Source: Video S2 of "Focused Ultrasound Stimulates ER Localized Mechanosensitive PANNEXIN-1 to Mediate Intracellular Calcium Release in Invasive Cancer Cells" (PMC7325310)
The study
The authors apply focused ultrasound (FUS) to cultured human cells while imaging intracellular calcium, and test which channels and calcium sources are involved in any calcium signals. They compare PC-3 prostate cancer cells, used as an invasive line, with HEK 293T cells, used as a non-invasive line.

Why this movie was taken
It is the HEK 293T recording of that comparison; no transfection or drug is mentioned for it. Cells are loaded with Fluo-4 AM, a calcium dye (brighter when intracellular calcium rises), shown in greyscale. Single panel, wide-field epifluorescence, 4x objective, so very many cells are in view. Images were recorded at 1 Hz, normally for 240 s; the file has 241 frames, so about 1 s per frame. A 46-MHz transducer (beam width about 70 µm) is on from 50 to 200 s, roughly frames 50 to 200. No clock, scale bar or mark of the ultrasound focus is visible in the two frames checked.

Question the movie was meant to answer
Does calcium fluorescence in HEK 293T cells change before, during or after the ultrasound stimulus, and if so, where and when?

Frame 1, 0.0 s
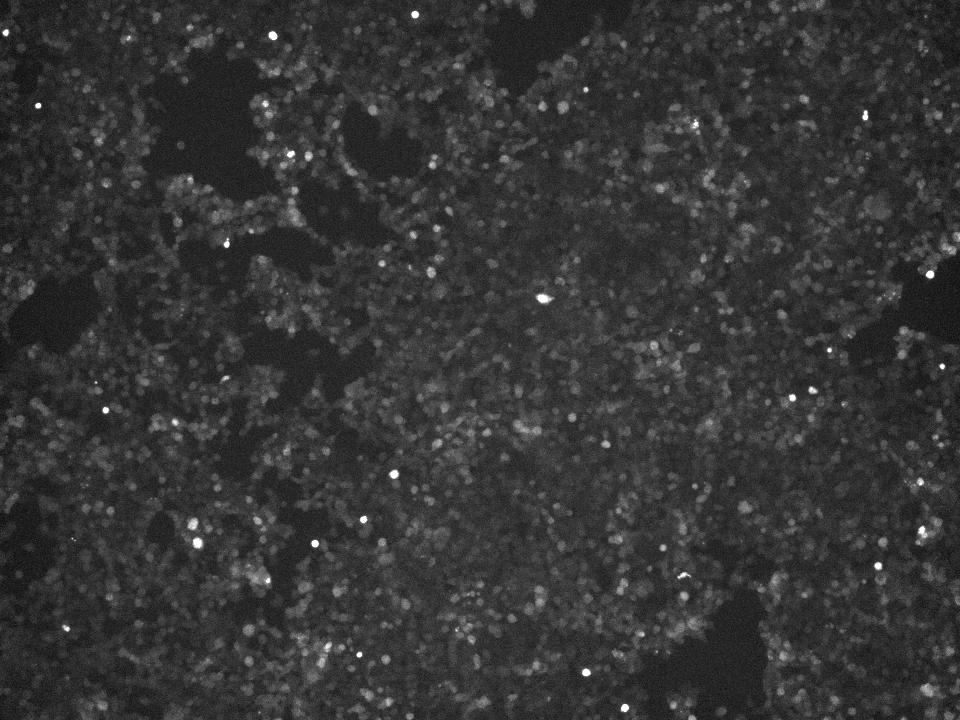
HEK 293T cells form a near-confluent sheet here, broken by cell-free gaps where the monolayer never closed or has peeled back. In cells generally, plasma-membrane and ER pumps hold cytosolic calcium near 100 nM, about ten-thousand-fold below the medium, while the ER keeps a large internal store. Opening a membrane channel, or IP3 receptors on the ER, therefore raises cytosolic calcium within seconds, and Fluo-4 brightens as it binds it. HEK 293T cells are electrically quiet; other work reports modest endogenous Piezo1 and store-operated entry, so they have some machinery that could respond to force. The experiment asks whether focused ultrasound, through radiation force, streaming or slight heating, engages it, in a beam only a few cells wide.

Ultrasound is still off, and most cells look to be at rest: their Fluo-4 signal is dim and varies modestly from cell to cell, with no bright cluster or wavefront suggesting a coordinated rise. Some of that variation probably reflects dye loading and cell thickness, since clumped cells at gap edges look brighter. The scattered, very bright, compact bodies are probably rounded, dying or calcium-overloaded cells, or dye-rich debris. A single frame cannot separate these from brief spontaneous transients; persistence through the baseline will.

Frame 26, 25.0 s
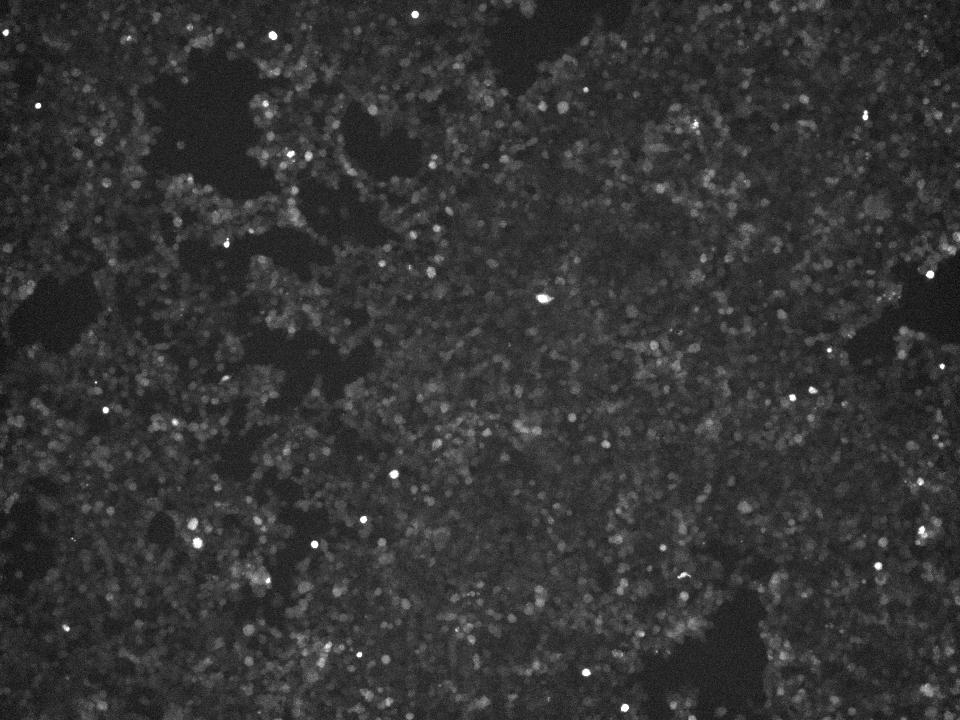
The HEK 293T cells stay at calcium rest through the first half of the baseline. Across 25 s nearly all of them keep their Fluo-4 brightness, apart from a slow loss of about 1 to 2% that fits bleaching, and no wave passes between neighbours. Influx and store leak are therefore probably balanced by the plasma-membrane and ER pumps, as expected in a non-excitable line. The rest is not absolute: one or two isolated cells brighten weakly, by roughly 15%, and fade again without involving their neighbours, as small spontaneous calcium events would.

Almost all the very bright compact bodies remain in place and stay bright, so they are not brief transients; dying, calcium-overloaded cells or dye-rich debris remain the likelier identities. One small body is an exception. It is bright at the start, then fades smoothly to the level of the sheet by about 18 s without moving. That could be the falling phase of a calcium rise in a small cell, or a damaged cell losing its dye; whether it brightens again would separate these. The quiet sheet gives a steady reference for judging any response once ultrasound starts.

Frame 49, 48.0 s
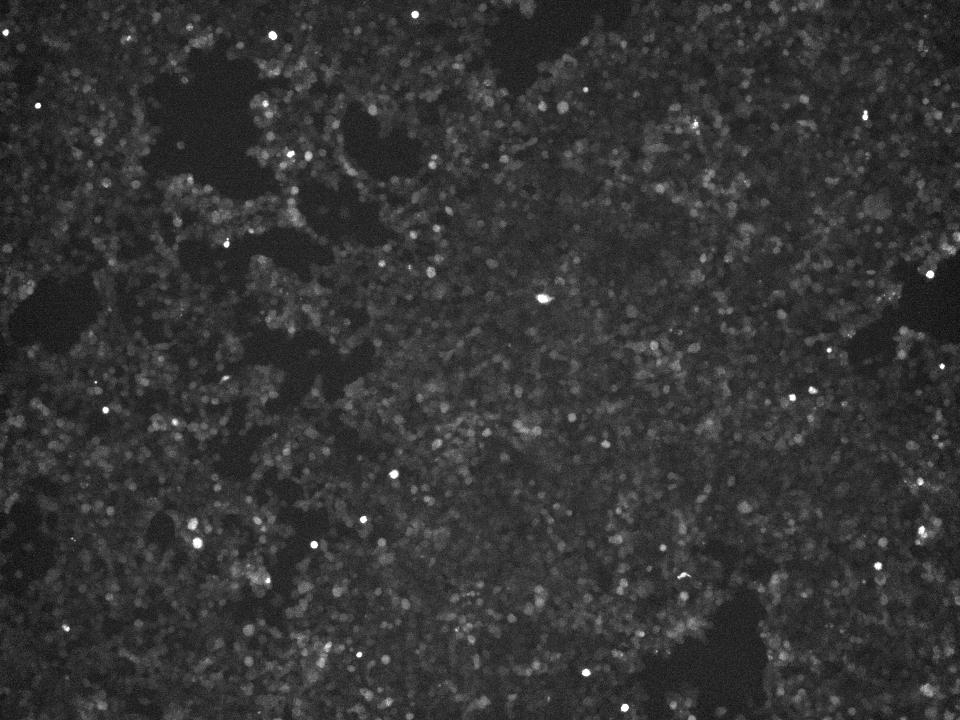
The HEK 293T sheet ends the baseline still at calcium rest as a population, while a few single cells signal on their own. From 25 to 48 s nearly all cells keep their Fluo-4 brightness and nothing spreads between neighbours, so leak into the cytosol is probably still matched by pump extrusion and ER reuptake. One isolated cell brightens by about 15% from near 33 s and is already declining by 48 s. Another, close to the edge of the field, begins to brighten at about 43 s and is still rising. A rise over several seconds in one cell with silent neighbours suggests a local release or influx that is not relayed. Because it starts before ultrasound, it marks spontaneous activity that must not be counted as a response later.

The cells hold their positions and the gap margins do not retract, so the sheet shows no sign of detaching. Nearly 50 s of fluorescence excitation has not provoked a coordinated calcium response, making light or handling stress a less likely explanation for any sharp, shared rise that begins after 50 s. This quiet says nothing yet about force sensitivity: mechanosensitive channels could be absent, or present but closed.

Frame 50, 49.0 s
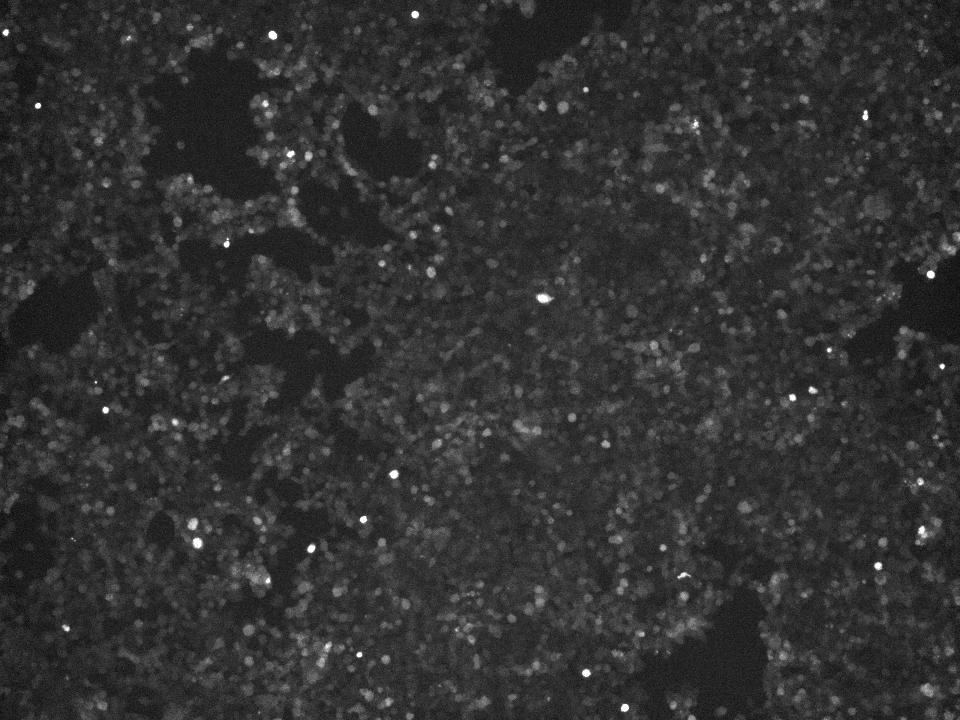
Fluid above the HEK 293T cells appears to start moving within this exposure, so ultrasound has probably switched on here, at the fiftieth frame, one second earlier than the nominal time by this count. One very bright, loose body in a cell-free gap shifts by about half a cell diameter, and several other bright bodies, still for the previous 48 s, move slightly in the same second. All of them move away from the central part of the sheet, in different directions on its different sides. Outward flow from a central axis, as acoustic streaming would produce where a beam meets the dish, explains this better than drift or separate weak tethers.

Fluorescence also falls by about 5% across the whole field in this one frame. The cell-free gaps dim along with the cells, and cells keep almost all their contrast against their surroundings, so this is not a fall in intracellular calcium. It is probably a loss of out-of-focus haze, for example as dye-containing medium over the sheet is displaced, though an optical effect of the transducer is possible. No cell cluster brightens. The cell near the field edge continues the slow rise it began several seconds earlier.

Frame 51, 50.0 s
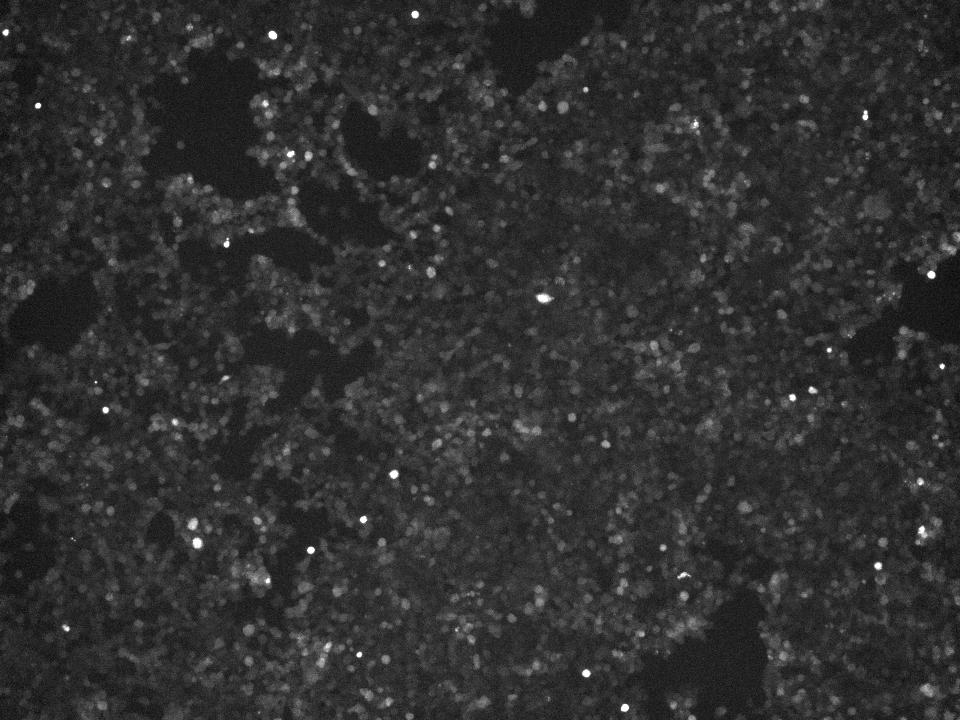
The HEK 293T cells give no beam-sized calcium response in the first second or so of stimulation, although flow is already acting over them. The bright bodies that moved a second ago move a little further outward, and the field-wide fluorescence falls again, to about 8% below baseline, most strongly over the central sheet and the gaps beside it. The cell-free gaps lose as much signal in proportion as the cells, so the dimming comes mainly from haze above the sheet, not from falling cytosolic calcium. Measured against their surroundings, the cells stay where they were, within 1 to 2%.

This does not yet argue against force sensitivity. In other work mechanosensitive channels open within milliseconds, but enough calcium must enter to be seen at this magnification, and IP3-driven store release usually takes seconds; ultrasound-evoked waves in invasive prostate cancer cells began 5 to 25 s after onset (PMC5545605).

The loose bright body in the gap has moved only slightly further and is still held, so it probably keeps some weak attachment. The attached cells hold their positions: whatever flow is present does not disturb the sheet.

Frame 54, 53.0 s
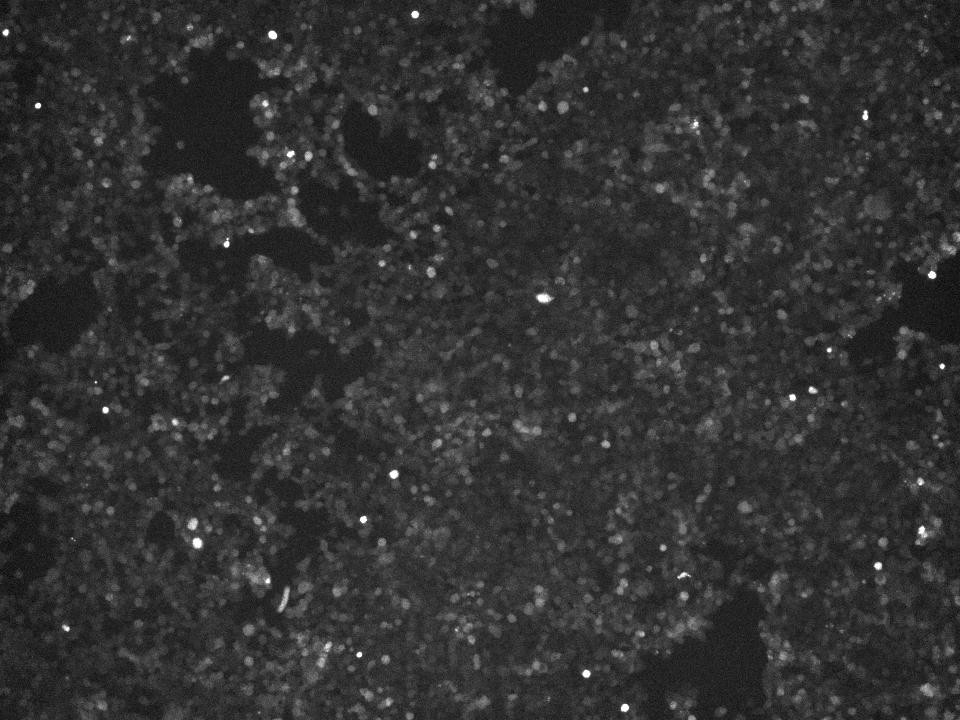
The HEK 293T cells still show no coordinated calcium response in the first four seconds of stimulation. Against the dimmed background the attached cells hold steady, with no beam-sized patch brightening and no wave, so the force reaching them has not yet produced detectable influx or store release across any group. The single cell near the field edge is still brightening, but it began before onset and lies far from the centre of the flow, so it is probably spontaneous. A slower IP3-driven rise remains possible. The background haze starts to recover at 53 s, probably as moving medium remixes.

What changes most is mechanical. The loose, rounded body in the gap stays held through 51 s, then breaks free and travels five to six cell diameters by 53 s, at up to about four cell diameters per second. Its elongated outline is motion during the exposure, not a cell changing shape. It moves outward from the central sheet, as the other displaced bodies do, so acoustic streaming is the likely cause. Those others creep by only a fraction of a cell diameter, which suggests that they are tethered and partly yielding, while the attached cells resist. The body's passage triggers no calcium signal nearby.

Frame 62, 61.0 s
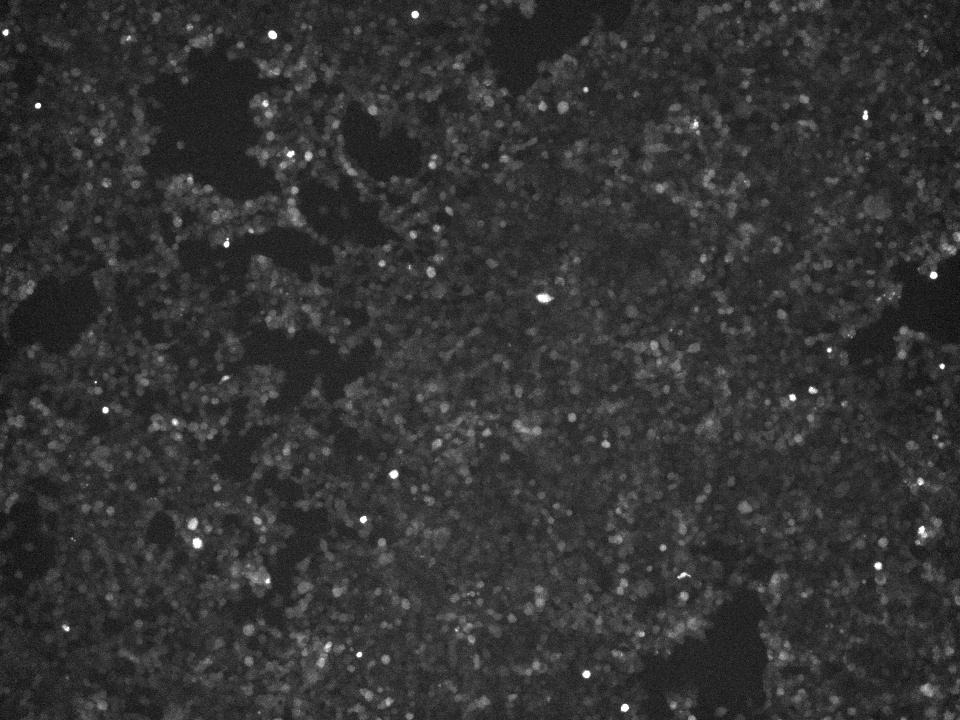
The HEK 293T sheet shows no coordinated calcium response about 12 s after the flow began. Measured against their surroundings, the cells hold steady, with no beam-sized patch brightening and no wave between neighbours. A large, fast influx like that expected from abundant, strongly gated mechanosensitive channels is therefore not apparent. The cells may have few force-gated channels, or the force may be too weak to open them. A later rise is still possible, since ultrasound-evoked waves in invasive cancer cells began 5 to 25 s after onset (PMC5545605). The one clear signal is the single cell near the field edge, which reaches its peak at about 61 s, roughly 40% above its starting level, with silent neighbours.

The detached body leaves its gap at 54 s, crosses over attached cells at 55 s, covering about six cell diameters in that second, and is passing out of the field at 56 s. It is therefore carried away by the flow in view, not lysed. The cells it passes over neither move nor brighten lastingly. The background haze has largely recovered, except over the central sheet, where it stays lower; this fits continued flow there.

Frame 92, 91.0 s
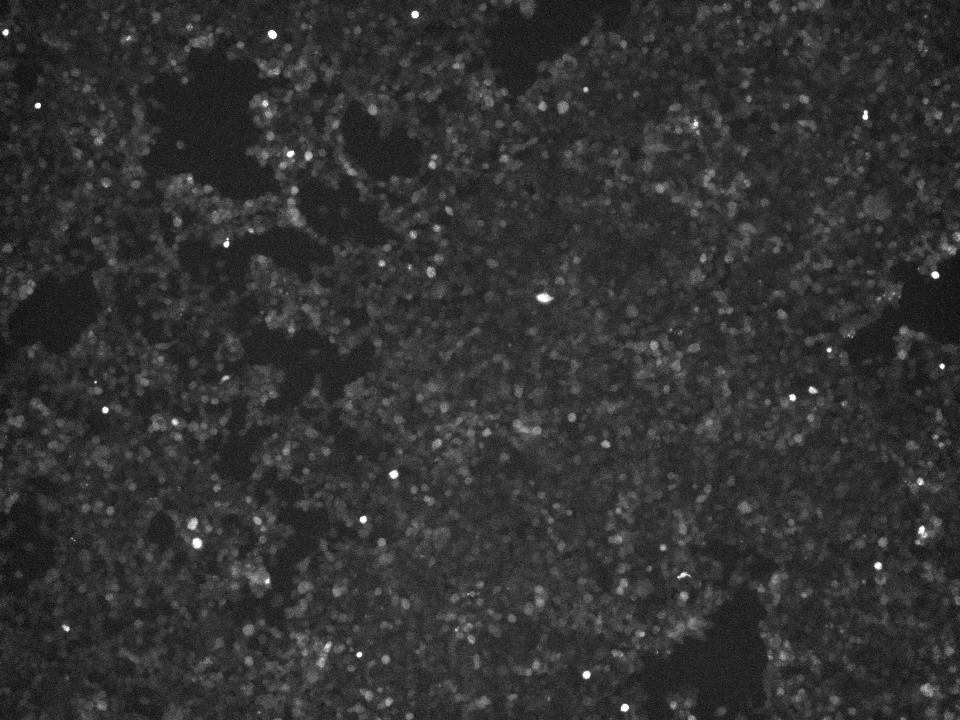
The HEK 293T sheet still shows no coordinated calcium response after about 42 s of stimulation. Nearly all cells keep their Fluo-4 contrast from 61 to 91 s, with no beam-sized patch brightening and no wave. In other work, ultrasound on invasive prostate and bladder cancer lines sets off calcium waves that begin within 5 to 25 s and spread at about 50 to 100 µm/s, probably relayed by a diffusing messenger (PMC5545605). Nothing like that starts here, so no cell is triggered strongly enough to recruit its neighbours.

Single cells do signal. The cell near the field edge is returning toward its resting level, as pumps clear the calcium. The small body that faded early in the baseline brightens again in the same place from about 88 s. Dye loss would not reverse, so it is probably a small living cell or fragment with repeated calcium rises, and its first came before ultrasound.

The flow persists: a bright body at a gap edge has crept outward by about half a cell diameter since onset, stretching a weak attachment, while the attached cells and gap margins hold. The stimulus therefore moves fluid over these cells without detaching them.

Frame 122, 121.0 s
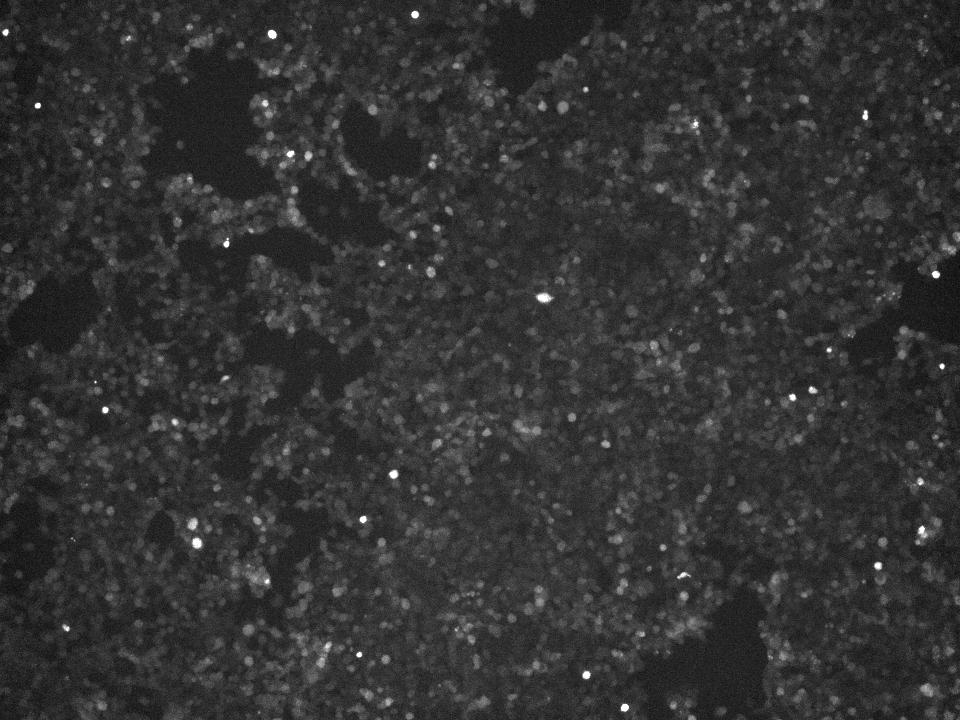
The HEK 293T sheet stays without a coordinated calcium response after about 72 s of stimulation, nearly halfway through. From 91 to 121 s nearly all cells keep the same Fluo-4 contrast, with no local cluster brightening and no spreading wave, so continued exposure has not built up into a shared response. Any small influx or store leak, including from slight heating, is probably being cleared by the pumps as fast as it arrives. The exceptions are isolated: the small body that had re-brightened fades again by about 100 s, and one cell far from the centre of the flow begins to rise near 112 s. Such single-cell events resemble those of the baseline and recruit no neighbours.

The sheet also shows no sign of widespread membrane damage. Torn or porated cells would be expected to flood with calcium and brighten, then often dim as dye leaks out, and no patch of cells does either. The cells and gap margins hold their places while loosely held bodies stay displaced outward, so adhesion is intact under the flow. This fits a stimulus too gentle to injure these cells.

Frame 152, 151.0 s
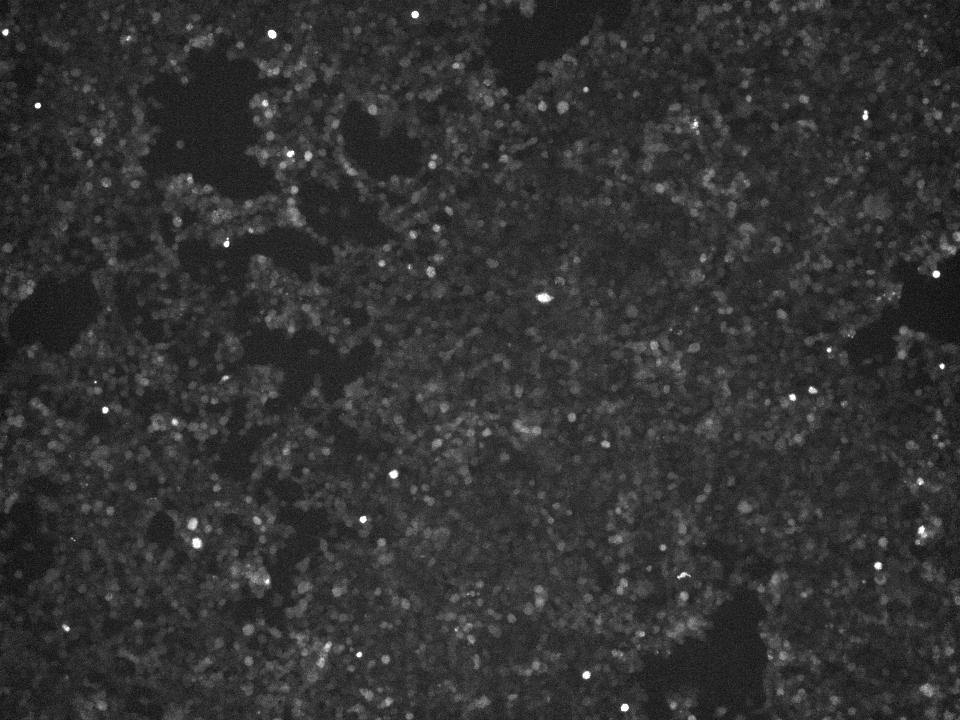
The HEK 293T sheet remains without a coordinated calcium response after about 102 s of stimulation, two-thirds of the way through. From 121 to 151 s nearly all attached cells keep their Fluo-4 contrast, and neither a local cluster nor a spreading wave appears. One isolated cell far from the centre of the flow is the clearest exception: it brightens by more than half from about 125 s and is back to rest within roughly 20 s. The rise and return show that an individual HEK cell here can raise its calcium, that Fluo-4 reports it, and that its pumps clear it, while its neighbours stay silent.

The sheet gives no sign of slow store depletion. If the stimulus were gradually emptying the ER, STIM proteins would be expected to open Orai channels and hold cytosolic calcium at a raised plateau, which should be visible as a lasting, shared brightening. None appears, although Fluo-4 reports cytosolic calcium and does not measure the stores, so their content remains untested. The cells also keep their dye and their positions, so they appear intact and attached.

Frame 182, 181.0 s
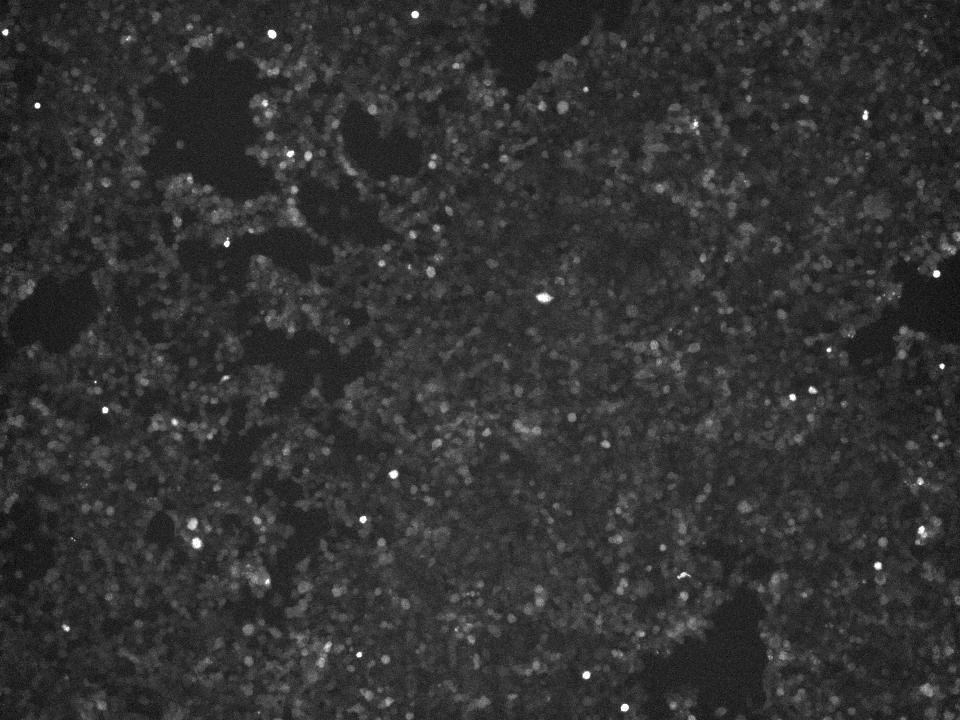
The HEK 293T sheet remains without a coordinated calcium response after about 132 s of stimulation, with some 20 s left. From 151 to 181 s nearly all cells keep the same Fluo-4 contrast, no cluster brightens, no wave starts, and the sheet and its gap margins hold their places. The isolated cell that signalled in the previous half minute fires a second, similar transient from about 172 s and is declining by 181 s, and another brightens briefly near 155 s. Repeated, self-limited rises in one cell fit a spontaneous oscillation, probably driven by IP3 and store refilling, better than a direct response to a steady force.

A late, cumulative response of the population is now less likely, but the quiet has limits. In other work Piezo1 inactivates within tens of milliseconds, so brief openings could admit too little calcium to register here. The sporadic transients show that the dye reports rises of about 15% or more in single cells, so a response of that size shared by a group would be seen; smaller ones could still be missed. The remaining test is whether the cells respond when the force is removed at about 200 s.

